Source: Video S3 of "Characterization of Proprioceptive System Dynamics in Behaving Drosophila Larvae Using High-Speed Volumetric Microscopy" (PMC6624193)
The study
The authors use SCAPE, a fast light-sheet method that images whole volumes, to follow the position, shape and calcium of multidendritic sensory neurons, thought to be proprioceptors, in larvae free to move.

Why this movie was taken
It is part of the ventral-side recordings of vpda, a class I neuron repeated in each segment with dendrites along the body wall. A second-instar larva crawls forward in a 300 µm wide water-filled channel. Genotype, from the matching figure: 410-Gal4, 20XUAS-IVS-GCaMP6f (x2), UAS-CD4-tdTomato. Top panel: tdTomato (calcium-independent membrane marker, shows cell shape). Middle: GCaMP6f (brighter when calcium rises). Bottom: merge, tdTomato red/magenta, GCaMP6f green. Images are probably depth projections, with square-root scaled brightness. The gut is autofluorescent. Posterior is left. Imaging is about 10 volumes per second; the clock runs from 0.0 to 13.0 s, and frames are repeated in the file. Scale bar probably 100 µm, as in the figure.

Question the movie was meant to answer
Does calcium in vpda neurons change as the larva crawls, and if so when and in which parts of the cell?

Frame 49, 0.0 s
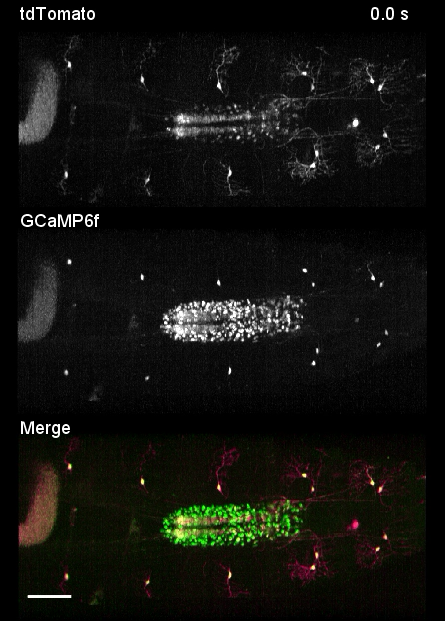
This crawling larva carries a repeated set of body-wall sensory neurons that probably tell its nerve cord how each segment is deforming. On each side, the three more posterior segments in view hold one neuron each, presumably vpda, with a soma and a dendrite running along the body wall. The two segments nearest the head hold paired cells with bushier arbors, probably thoracic neurons of other types. Between the two rows lies the ventral nerve cord, where many Gal4-expressing cell bodies fill with GCaMP6f, while membrane-bound tdTomato picks out two longitudinal tracts of neuropil.

In forward crawling, a wave of muscle contraction normally travels from tail to head, shortening and folding each segment in turn. The experiment asks whether this bends vpda dendrites and raises their calcium, with tdTomato controlling for movement and shape.

For now the segments look roughly evenly spaced and the dendrites spread out, so no wave is obvious within the field. GCaMP6f shows mainly in somata, with little in the dendrites that tdTomato reveals, which suggests low dendritic calcium. One neuron near the head does show GCaMP6f along its main dendrite. Somata hold more indicator than thin branches, so their brightness alone does not mean activity. The autofluorescent gut appears in both channels.

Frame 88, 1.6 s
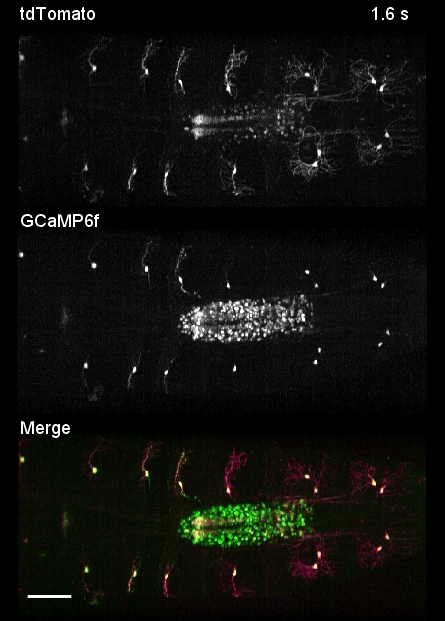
A forward contraction wave has entered from the tail, and the vpda neurons respond as it reaches them. The neuron that was most posterior at 0.0 s closes on its anterior neighbour, cutting their spacing from about 170 to 80 µm, while another segment follows in from behind. The thoracic neurons barely move, so the body wall is shortening from behind rather than sliding as a whole.

As each segment shortens, its vpda dendrites fold into a narrow bundle and GCaMP6f appears along them, first in the posterior pair from about 0.8 s, then in the next segment by 1.3–1.6 s. There it also fills a process running toward the nerve cord, probably the axon. Bundling concentrates both markers, but GCaMP6f gains on tdTomato, so calcium is really rising, probably through mechanosensitive channels opened by dendrite bending. The next vpda forward is only starting to fold and stays dim. The rearmost neuron's segment is already re-lengthening, and its dendrites look fainter.

The viscera move the other way. The gut withdraws at the rear of the field by about 0.4–0.5 s, and a midline structure behind the nerve cord is carried about 160 µm tailward by 1.4 s, probably displaced as body contents give way to the shortening segments.

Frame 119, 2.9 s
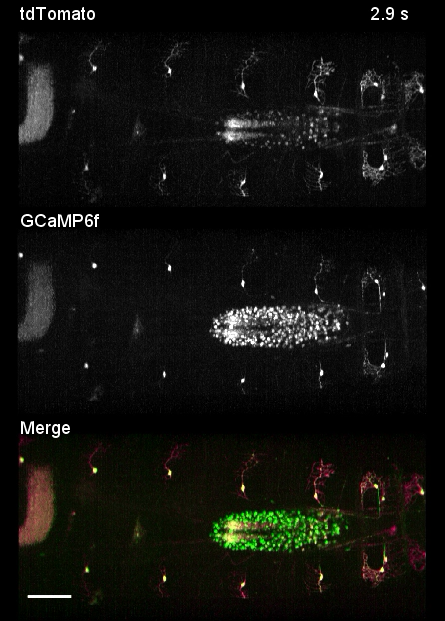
The contraction wave has run forward into the thorax, and the calcium response has travelled with it at roughly 0.4–0.5 s per segment. The most anterior vpda pair, dim at 1.6 s, folds tightly by 1.8 s while still dominated by tdTomato. GCaMP6f rises along its dendrites by about 2.0 s, then shows in a probable axon toward the nerve cord. Calcium thus follows the folding, which fits mechanical activation and argues against bundling alone.

The next thoracic cells follow. As their segment shortens, their arbors compress into arches and GCaMP6f fills dendrites on both sides by 2.5 s, so the response is not confined to vpda.

Behind the wave, vpda spacing returns to about 170 µm, the dendrites spread, and GCaMP6f retreats toward the somata. Some signal lingers in more anterior dendrites, probably reflecting slow calcium clearance and indicator decay.

The nerve cord advances mainly after 2.2 s, later than the body wall beside it. The gut slides in from behind while the rearmost vpda stay put, so the viscera move partly independently of the body wall.

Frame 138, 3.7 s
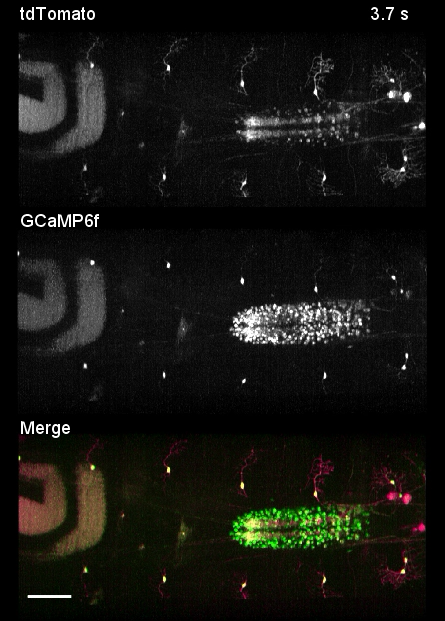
The contraction wave is leaving the thorax. As the thoracic segment re-lengthens, its sensory neurons unfold and their calcium falls. Their arched arbors hold until about 3.1 s, then move headward and spread by 3.4–3.7 s, restoring a spacing of about 170–180 µm from the nearest vpda. GCaMP6f dims along the dendrites while tdTomato still outlines fanned branches, so the decline reflects more than loss of the arbor from view. Somata and a short proximal process stay bright, notably on one side.

Behind the wave, vpda neurons stay extended and almost stationary. Dendritic GCaMP6f lingering in the two more anterior pairs fades further, fitting slow calcium and indicator recovery rather than continued activation. No new fold has entered from the tail.

The viscera are still catching up: the nerve cord advances about 45 µm and the gut over 100 µm past the anchored vpda. Rounded bodies appearing near the head from 3.3 s are strong in tdTomato but weak in GCaMP6f, so they are probably head structures entering view, not a calcium response.

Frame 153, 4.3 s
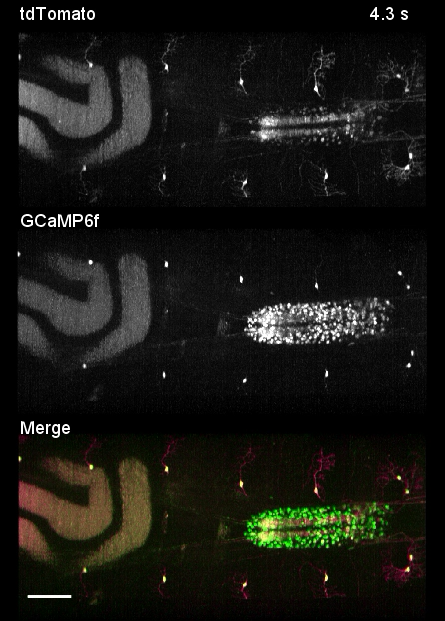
The body wall is now at rest between waves, and the sensory neurons are returning toward baseline. The vpda somata hold their spacing and barely move, with spread dendrites that tdTomato still traces clearly. Dendritic GCaMP6f is now almost gone, fading last in the most anterior vpda and along the short thoracic process that was bright at 3.7 s. Loss of calcium signal in extended, visible arbors again ties activity to folding. The bright somata probably reflect indicator content.

Forward movement is now mainly inside the animal and at the head. The rounded tdTomato-rich bodies leave anteriorly by about 4.2 s, while thoracic neurons advance only about 10–15 µm, as expected if the head is re-extending. The gut slides another 105 µm or so and the midline structure about 85 µm, but the nerve cord only about 30 µm, so both are closing on the cord. Gut sweeping past unmoving vpda somata evokes no visible dendritic calcium rise, suggesting that visceral movement alone is not an effective stimulus.

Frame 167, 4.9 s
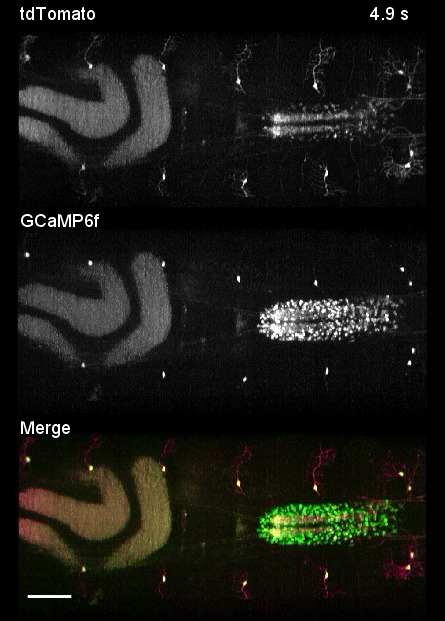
The forward shift of the viscera has now run its course, and the next contraction may be starting at the tail end of the field. The gut advances about 45–50 µm and the nerve cord about 30–35 µm past nearly stationary body-wall neurons, but both slow and stop by about 4.7–4.8 s. This suggests that the internal organs have caught up with the body wall after the last stride.

The posterior soma at the edge of the field then begins to creep headward from about 4.6–4.7 s. It closes on its anterior neighbour by about 20 µm, while that neighbour and most vpda somata stay within a few micrometres. Shortening that starts at the rear fits early wave arrival, although it is seen on only one side.

Its dendrite shows no clear GCaMP6f rise yet, so this small shortening does not visibly activate it. Elsewhere, calcium signal along the last proximal processes has faded further, leaving spread, tdTomato-labelled arbors near baseline.

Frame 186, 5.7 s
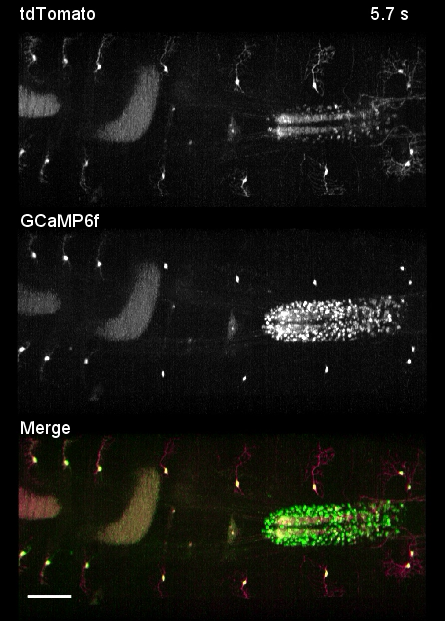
A second contraction wave is now clearly under way, confirming the early shortening at the tail as its onset. The last two vpda somata on the first side to move close from about 145 to 115 µm by 5.3 s, then to 75 µm by 5.7 s, while the next gap has only begun to shrink. New neurons enter behind them on both sides, so the wave is bilateral.

As these segments shorten, GCaMP6f faintly appears along the posterior dendrites from about 5.4–5.5 s. The vpda just ahead is still dominated by tdTomato in its dendrite, and those further forward remain extended and dim. The response therefore recurs with each wave and again trails the deformation.

The inner gut loop fades from view as the tail shortens, probably lifted dorsally out of the imaged depth, and gut reappears farther back, perhaps the same loop pushed tailward. The front gut limb and the midline structure ahead of it have so far slipped only about 10–15 µm tailward, while the nerve cord edges about 10 µm headward over the interval. The viscera ahead of the wave are therefore starting to shear against the cord before the neighbouring body wall moves.

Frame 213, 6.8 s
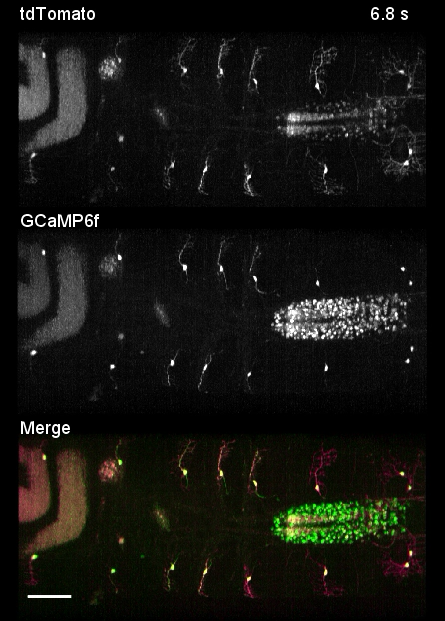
The second contraction wave crosses three body segments, and each vpda neuron again raises its calcium as its segment folds. In one row, neighbouring somata crowd to about 65–85 µm apart, from roughly 155–165 µm. GCaMP6f spreads through successive dendrites at about 5.9–6.0, 6.4 and 6.7–6.8 s, similar to the first wave's pace. Processes toward the nerve cord, probably axons, also brighten.

The two sides offer a natural comparison. In the most anterior of these pairs, one soma has been drawn headward about 40 µm and its dendrite is GCaMP6f-bright, whereas its partner has moved only about 10 µm and its dendrite remains dominated by tdTomato. Calcium therefore tracks local deformation rather than a body-wide signal. The next vpda ahead remains spread and dim.

Behind the wave, spacing returns to about 150–175 µm and dendritic GCaMP6f fades. The viscera move opposite to the wave. The gut's front limb fades at about 5.9 s and re-forms with the same bend roughly 170 µm farther tailward, settling after 6.4 s, and the midline structure slips about 160 µm tailward. The gut portion that seemed to enter from behind is thus probably the same loop, set back as the contracting segments pass over it.

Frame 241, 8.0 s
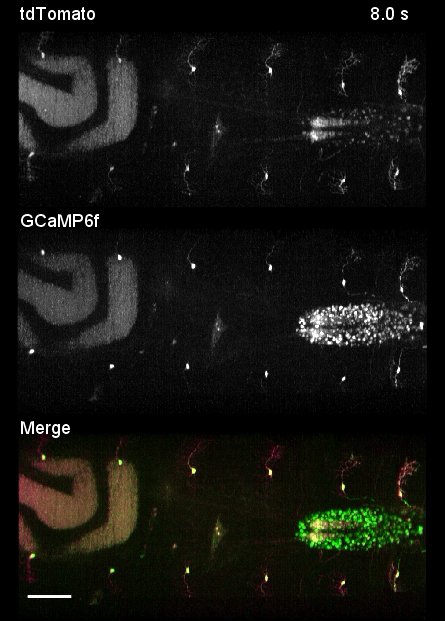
The second contraction wave passes the most anterior vpda pair and reaches the edge of the thorax. The anterior vpda dendrites bundle by about 7.2 s while still dominated by tdTomato. GCaMP6f then fills them at about 7.4 s, along with a probable axon running to the nerve cord. This repeats the first wave's roughly 0.2 s lag between folding and calcium. The lagging partner noted at 6.8 s also brightens by about 7.2 s, supporting a local trigger on each side.

As segments re-lengthen, the posterior vpda regain a spacing of about 170 µm and lose dendritic GCaMP6f. The anterior pair is only partly unfolded at 8.0 s and still bright. The thoracic arbors compress as they leave the field. On one side GCaMP6f begins to fill the arbor at about 7.6–7.7 s, as in the first wave, while the opposite arbor leaves before any clear response.

The viscera then reverse and catch up: the gut advances about 120 µm, fastest after 7.6 s, while the nerve cord advances only about 55 µm. The cord's anterior neuropil fades from 7.2 s and partly returns, probably because the cord tilts out of the imaged depth.

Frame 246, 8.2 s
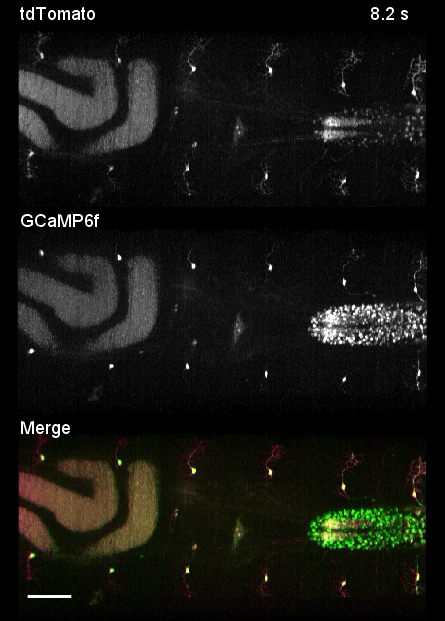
The segment at the front of the field is re-lengthening as the second wave moves beyond it, and its vpda pair is being carried headward and unfolded. These two somata advance about 30 and 45 µm, while the next pair behind stays anchored, so the gap between the pairs opens from roughly 125–130 to 160–167 µm in 0.2 s, near its resting length.

GCaMP6f still marks the front pair's dendrites but looks weaker, although part of each arbor is now cut off by the field edge. Mechanical recovery seems to outpace calcium decay, as after the first wave. One anchored neuron just behind keeps only a faint trace in its dendrite and probable axon.

The viscera are still catching up: the gut and a midline structure ahead of it both shift about 45 µm, the nerve cord only about 28 µm. The posterior vpda that the gut passes again show no dendritic calcium rise.

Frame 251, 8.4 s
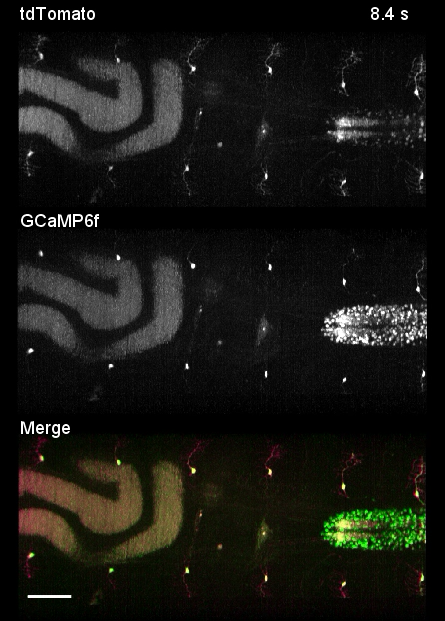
The body wall has almost finished re-extending after the second wave, while the viscera are still being carried headward. The front vpda somata advance only about 10 µm, compared with 30–45 µm in the preceding 0.2 s. Their gap to the anchored pair behind reaches about 170–175 µm, so that segment is back near resting length.

GCaMP6f still traces the front pair's dendrites, mostly on one side, although the field edge limits the comparison. The faint probable axon of the neuron just behind has almost disappeared, while its dendrite keeps a trace. Calcium or indicator recovery thus still trails unfolding.

The gut, the midline structure and two small marked bodies between them all shift about 55 µm together, so these bodies probably belong to internal tissue rather than the body wall. The nerve cord advances only about 30 µm, perhaps restrained by its nerves and attachments. Posterior vpda remain anchored without a dendritic response, and no third wave is visible.

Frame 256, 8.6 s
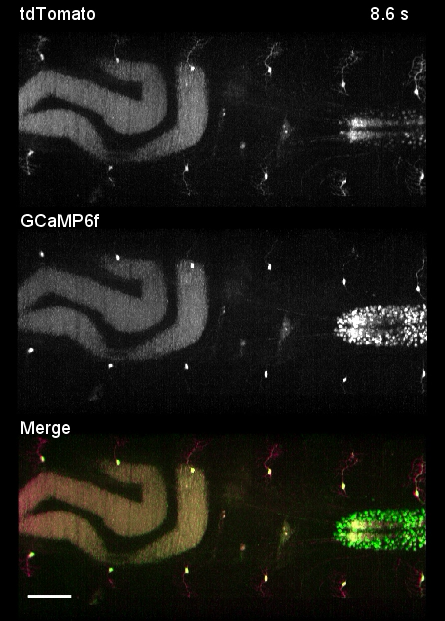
The front segment has finished re-extending, so the body wall is at rest while the viscera complete the stride inside it. The front vpda somata, which were still creeping headward a moment ago, now hold position, as do the anchored pairs behind them.

The gut advances about 60 µm and the midline structure and small marked bodies about 50–55 µm, again nearly as one unit, but the nerve cord moves only about 30 µm, so the gut keeps gaining on it. Faint tdTomato strands trailing back from the cord are probably segmental nerves; they fit the idea that the cord is tethered, though they do not prove it.

The leading gut loop now overlaps one vpda soma in projection, yet its dendrite stays spread and tdTomato-dominated, with no clear GCaMP6f rise. Depth projection cannot show whether they touch. GCaMP6f still lingers in the front dendrites without folding or movement, consistent with slow recovery. No third wave is visible.

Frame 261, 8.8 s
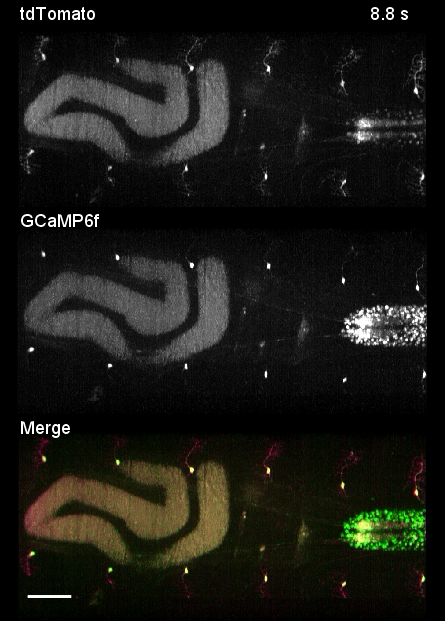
The viscera are nearing the end of their catch-up inside a body wall that is already at rest. The gut advances about 45–50 µm, the midline structure and small marked bodies about 40–47 µm, and the nerve cord only about 20 µm, all less than in the preceding 0.2 s. The vpda somata stay within a few micrometres. The gut has narrowed its gap to the cord from about 285 to 255 µm.

The leading gut loop has now passed the vpda soma it overlapped, leaving that cell between two gut limbs. Its dendrite stays spread and tdTomato-dominated throughout, strengthening the case that gut passage without body-wall folding does not visibly raise vpda calcium.

Thin strands converging on the cord's posterior end, probably segmental nerves, look straighter and now show in GCaMP6f too. They may be drawn taut as the cord advances, or simply lie better in the imaged depth. Residual GCaMP6f still traces the front dendrites, and no third wave is evident.

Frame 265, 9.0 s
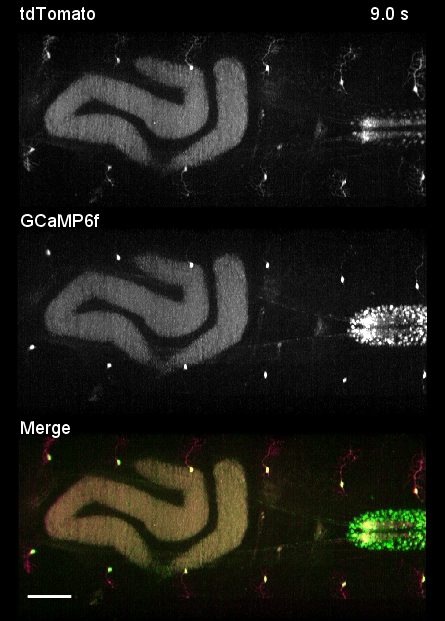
A third contraction may be starting at the tail while the viscera are still finishing the second stride. The rearmost vpda soma on one side creeps steadily headward by about 10 µm, narrowing the gap to its stationary neighbour from roughly 169 to 159 µm. Its opposite partner shifts only a few micrometres. This resembles the first sign of the second wave at about 4.6–4.7 s, again on the same side first, but the movement is still too small to be certain. The creeping neuron now belongs to the next segment back, because the animal has moved forward through the field, so the 4.3 s between these two signs is not the stride period of any one segment. Neither posterior dendrite shows a clear GCaMP6f rise, as expected if calcium follows folding.

The gut still advances about 42–45 µm and the midline structure about 36 µm, but the nerve cord only about 12 µm, so the cord is stopping first. A second gut limb now overlaps the vpda soma passed earlier, again without a visible dendritic response. Farther forward, residual dendritic GCaMP6f weakens in arbors that tdTomato still shows spread, consistent with slow recovery.

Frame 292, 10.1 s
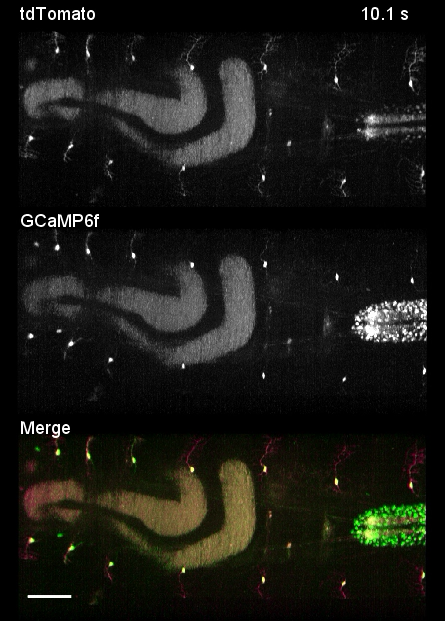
A third forward contraction wave is now travelling along the abdomen, confirming the creep at 9.0 s as its onset. The spacing between the last two vpda somata seen then falls from about 155 to 100 µm on one side and from 180 to 90 µm on the other, and new neurons follow in behind on both sides.

The calcium response travels with the shortening. GCaMP6f appears along the rearmost dendrites by about 9.5 s, with a probable axon on one side, then in the next vpda by roughly 9.7–9.9 s; its opposite partner has only a short trace by 10.1 s. The vpda ahead stay anchored, with spread dendrites and no visible response.

The viscera turn round. The front gut limb and the midline structure finish their advance by about 9.4–9.5 s, then slip about 10–15 µm tailward, while the nerve cord gains only about 10 µm. At the rear, the gut thins out over the shortening segments from about 9.5 s, probably pushed out of the imaged depth, and its rear bend reappears behind them, as if the same loop were being set back tailward as in the second wave. Farther forward, residual dendritic GCaMP6f has nearly gone.

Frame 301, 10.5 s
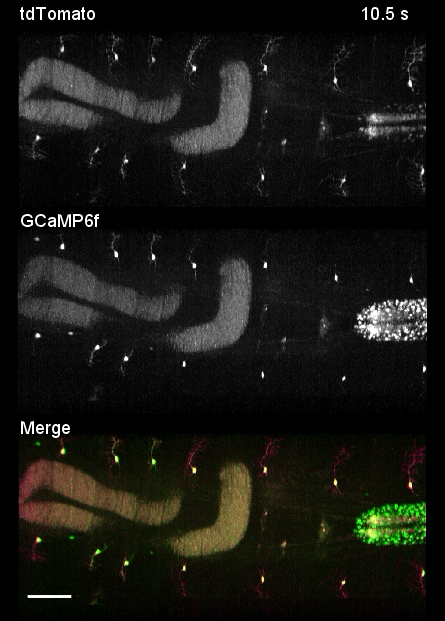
The third contraction wave moves forward by roughly one segment, so sensory neurons just behind its front are activated while those at the rear are released. The rear gap re-lengthens from about 72 to 122 µm on one side and 91 to 136 µm on the other, and GCaMP6f fades from the rearmost dendrite on the first side. The next gap ahead of the wave shrinks from about 134 to 94 µm and from 166 to 131 µm, so one side still leads.

On the lagging side, the vpda that had only a short trace now shows GCaMP6f along a longer stretch of dendrite. Its leading partner also lights up a thin process toward the nerve cord, probably its axon. The next vpda forward is starting to fold on the leading side, but its dendrite remains tdTomato-dominated.

The middle gut loop pulls back and its link to the front bend vanishes, probably moving out of depth. The midline structure and a small marked body slip tailward 6–12 µm as the cord edges forward, repeating the second wave's internal shear.

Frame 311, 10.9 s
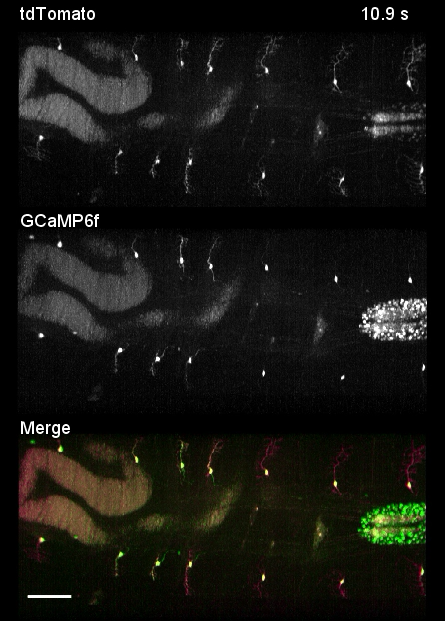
The third wave advances by roughly another segment, handing vpda activation forward again. The rear gaps re-lengthen to about 175–180 µm, near resting length, while the segment at the front of the wave shortens from about 90 to 65 µm on the leading side and from 130 to 75 µm on the other.

The vpda that was folding but tdTomato-dominated at 10.5 s now responds. Its probable axon shows GCaMP6f by about 10.7 s and its dendrite brightens by 10.9 s. Its opposite partner, which has narrowed its arbor, gains a fainter dendritic trace and a cord-directed process at 10.8–10.9 s, so the side-to-side lag persists in both shape and calcium. The next vpda ahead stay spread and dim. Those just released keep some dendritic GCaMP6f as spacing recovers, again fitting slow decay.

The front gut bend breaks into fading patches, probably displaced out of the imaged depth by the shortening segments. The midline structure slips another 10 µm tailward while the nerve cord edges headward.

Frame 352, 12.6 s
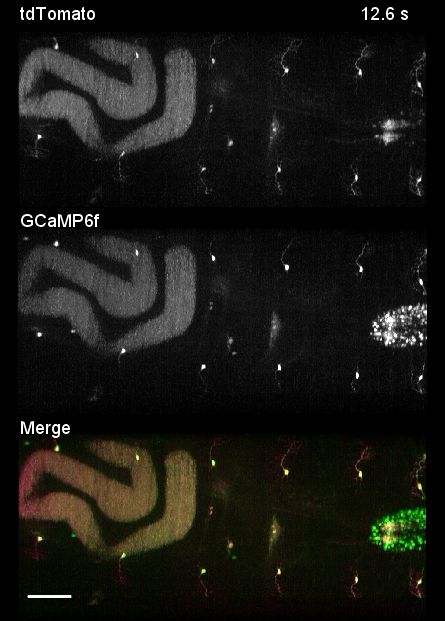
The third wave completes its run through the abdomen, activating each vpda as its segment shortens and leaving a re-extended body wall. The foremost interval still in view closes from about 155 to 72 µm by 12.0 s, then reopens to about 137 µm. On the leading side its vpda shows GCaMP6f in a probable axon by about 11.7 s, when its partner has hardly moved and stays dim. By 12.0 s both have bright dendrites, so local folding again predicts timing on each side. Farther back, spacing returns to about 165–185 µm and dendritic GCaMP6f fades, leaving traces toward the head.

The viscera slip the other way. The front gut limb, broken up at 10.9 s, is re-formed by about 11.6 s some 150 µm farther tailward, with its bend unchanged, and the midline structure moves about 150 µm tailward by 11.8 s; a small marked body follows. The midline structure then rebounds about 45 µm headward by 12.6 s and the gut restarts from about 12.1–12.2 s, so catch-up is beginning. A granular round body appears ahead of the gut in both channels at 11.5 s and fades by 12.3 s, as one did at the same stage of the second wave (6.6–7.0 s), so it is probably internal tissue crossing the imaged depth rather than a calcium response.

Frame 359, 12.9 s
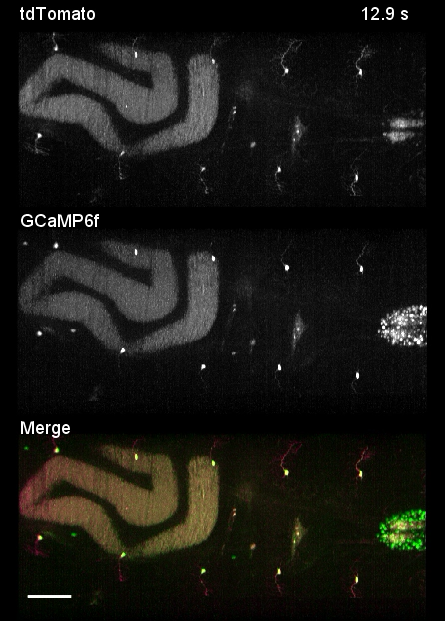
The third wave has left the field, and the viscera are now in their catch-up phase inside a body wall that is nearly still. The front vpda pair is carried headward out of view by about 12.8 s, as expected if the segment ahead is still re-extending, while every pair behind it holds within 1–2 µm. The gut, the midline structure and the small marked bodies each advance about 50–55 µm, almost as one unit, picking up speed after 12.7 s. The nerve cord moves only about 15–20 µm, so its lag repeats for a third stride.

The front gut limb reaches and overlaps a vpda soma on one side. Its dendrite stays extended and its faint GCaMP6f trace fades rather than rises, again indicating that visceral passage without folding is a poor stimulus. Residual calcium signal persists weakly in the more anterior dendrites, consistent with slow recovery. The rear somata have not begun to creep, which fits the rhythm so far, since the same segments have shortened only about every 5–5.5 s.

